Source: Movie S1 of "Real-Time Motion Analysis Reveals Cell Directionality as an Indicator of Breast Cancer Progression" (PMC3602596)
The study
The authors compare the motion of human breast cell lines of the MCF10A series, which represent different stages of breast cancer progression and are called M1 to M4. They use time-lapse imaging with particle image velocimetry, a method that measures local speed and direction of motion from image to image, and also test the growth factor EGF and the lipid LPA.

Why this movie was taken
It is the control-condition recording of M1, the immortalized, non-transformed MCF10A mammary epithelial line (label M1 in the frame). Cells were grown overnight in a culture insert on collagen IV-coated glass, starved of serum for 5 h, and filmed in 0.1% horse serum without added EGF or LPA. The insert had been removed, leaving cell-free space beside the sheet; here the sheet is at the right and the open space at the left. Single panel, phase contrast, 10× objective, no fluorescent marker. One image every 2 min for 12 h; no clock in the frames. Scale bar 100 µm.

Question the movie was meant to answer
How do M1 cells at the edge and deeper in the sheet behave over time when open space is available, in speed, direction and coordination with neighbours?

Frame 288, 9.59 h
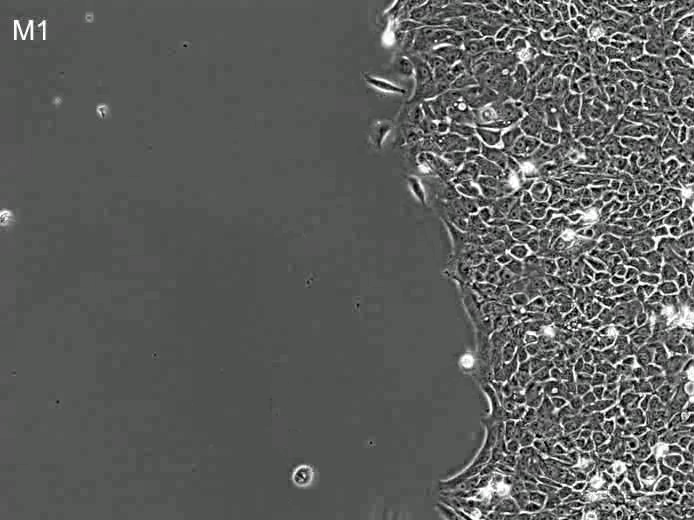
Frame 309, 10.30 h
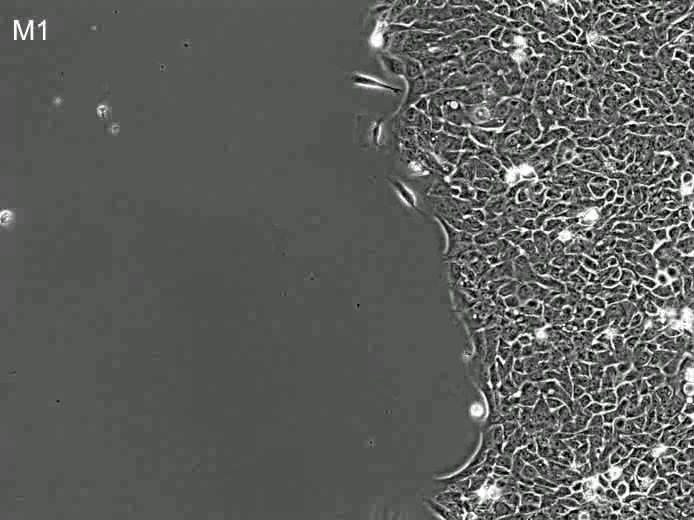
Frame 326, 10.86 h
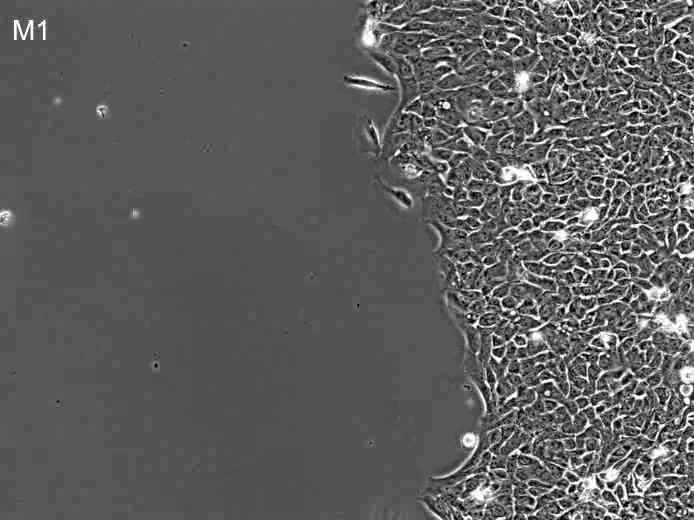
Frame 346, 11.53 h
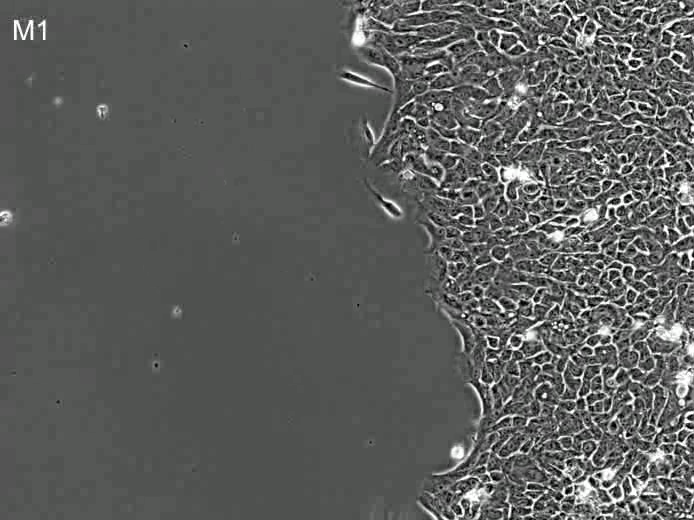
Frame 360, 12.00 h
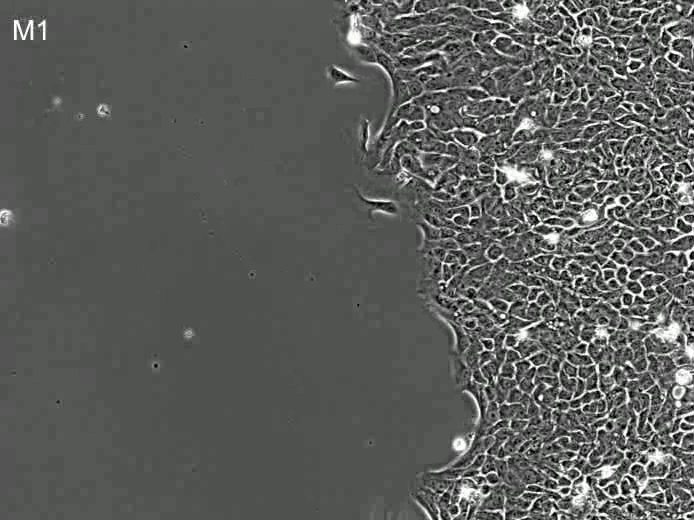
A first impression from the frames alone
The apparent leader cell touches the sheet at the hollow of a concave arc, not at the tip of a bulge. Seen: from about 9.6 to 11.6 h the outward-pointing spindle has its inner end at or near the middle of a smooth concave margin. The arc stays concave and lengthens, then the cell withdraws its inner end and moves out, leaving clear space. Known: a leader pulling on followers would be expected to draw the margin outward locally. Inference: the contact transmits little force, and the cell may be repelled or released by a contractile edge (contact inhibition of locomotion) rather than leading. This would be a way of shedding single cells from a non-transformed sheet without fingering.

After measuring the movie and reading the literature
Loose cell briefly reaches back to hollow edge
One spindle-shaped cell that seems to lead the sheet had in fact come loose about an hour earlier; it later stretches a thin tail back toward the middle of a hollow in the sheet edge, appears to touch it, then withdraws the tail and moves off.

The mechanism cannot be tested here: force, actin, myosin and E-cadherin were not imaged, and there is one event in one M1 field. The countable test, whether such contacts sit in hollows, went against a rule: 1 of 3 spindles in this movie and 0 of 4 other movies in the frames viewed.

For that one cell the geometry is real. From about 9.5 to 11.6 h its inner end lies opposite the middle of a margin that is concave in every sampled frame. The fitted radius grows from 31 to 91 um as the arc flattens, and no drawn-out point exceeds a pixel in frames 324-360.

The story behind it needs changing. The cell was not leading. It left a flatter margin at about 8.4-8.6 h, rounded up, spread again, and only then sent a process back toward the sheet. For over an hour the process mostly ends 6-13 um short of the bright margin line. Its end then barely moves while the margin advances onto it. Close contact, as far as phase contrast can tell, lasts about 20-25 minutes around 11.1-11.5 h; the tail is then withdrawn within minutes. The margin does not recoil.

Is the contact weak? Lack of cusp and recoil suggests so. Against this, the hollow advanced fastest with the tail near (7.8 rising to 17-19 um/h, then 7.3 after release). But it sped up across a visible gap, slowed before release, and neighbouring tissue moved similarly. Pulling is unlikely, not excluded.

The proposed release or repulsion by a contractile edge is only partly supported. Release had already happened. Contact inhibition of locomotion and ordinary tail release fit about equally well. The lower spindle also lost a tail, at the end of an arc.

Other cells argue against a special role for hollows. The middle spindle rode a convex tip for about 3 h before leaving, touched a pointed end of the margin later and stood apart again by frames 355-360. In M2 an edge cell sheds from a convex tip. In M3 a loose cell is re-absorbed.

The paper does not discuss this. M1 is called a tight sheet and its plots are averages. Its stainings show isolated, vimentin-bright M1 cells and elongated nuclei beyond the edge. The nearest paper opened shows MCF10A front cells detaching when junctions are weakened; what remains new is one loose cell reaching back to a hollow.

Verdict: a correctly seen shape, a wrong starting point, and a modest single case of known behaviour. Scoring many M1 fields would test more.

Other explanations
1. Contact inhibition of locomotion at the margin (about 40%). For: approach, 20-25 min of close contact, withdrawal away. Against: it was a tail, not a clear lamella, that touched; n = 1.
2. Ordinary trailing-edge release unrelated to contact (about 40%). For: the front drifted left throughout (x 365 at frame 288, 335 at 360); the lower spindle also lost a tail to the margin at about frames 312-316 at the end of another arc, not in its middle. Against: only the timing after closest approach.
3. The cell is a leader pulling the hollow outward (about 10%). For: the hollow's speed about doubled with the tail near and fell afterwards. Against: the cell was separate before; speed rose across a visible gap and fell before release; no recoil; tissue behind rose from 10 to 18 um/h, within the 11-21 um/h of neighbouring strips over frames 272-336.
4. The arc sheds or expels the cell (first reader's wording; about 7%). Against: it left at about 8.5 h from a flatter margin; the next spindle left from a convex tip.
5. Optical or compression artefact (about 3%). The arc and the withdrawal are large; only the contact time is blurred by the halo.

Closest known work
NEAREST OPENED: PMC12884785 (passages): in MCF10A wounds, PKN2 knockout or EDTA makes many front cells detach and migrate singly. Same: single MCF10A cells leaving the edge. Left as new: a spontaneously loose cell reaching back to a hollow and withdrawing, n = 1.
PMC6110746 (passages opened): followers choose leaders; induced leaders transiently break the peripheral actin cable. Same: edge cable and leaders. Differs: no loose cell touching back in the passages read.
Abstracts only: PMC10482382 and PMC12527913: crawling at convex edges, actin cable or purse string at concave edges; explains a smooth arc, no loose cell. PMC6589087: fibrosarcoma cells repelled by epithelial cells; two cell types, not one line. PMC4761371: review of contact inhibition of locomotion. PMC7596476: wound-edge keratinocytes migrating individually.

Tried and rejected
Arc recoil at release: none. A drawn-out point on the arc: none beyond one pixel in frames 324-360; residuals of 2-4 um in frames 296-320 came with a mislocated tip row and were not used, so a small cusp in those frames is not excluded. A special boost of tissue behind the arc: within the range of neighbouring strips. A rule that such cells sit in hollows: rejected, 1 of 3 spindles; the middle one rode a convex tip for about 3 h (frames 113-198) and left at about 200-206, and M2 cells sit on tips. A rule that only hollows repel: the middle spindle parted from a pointed end. Early margin tracks jumped inward below row 100 after frame 330 and were replaced.

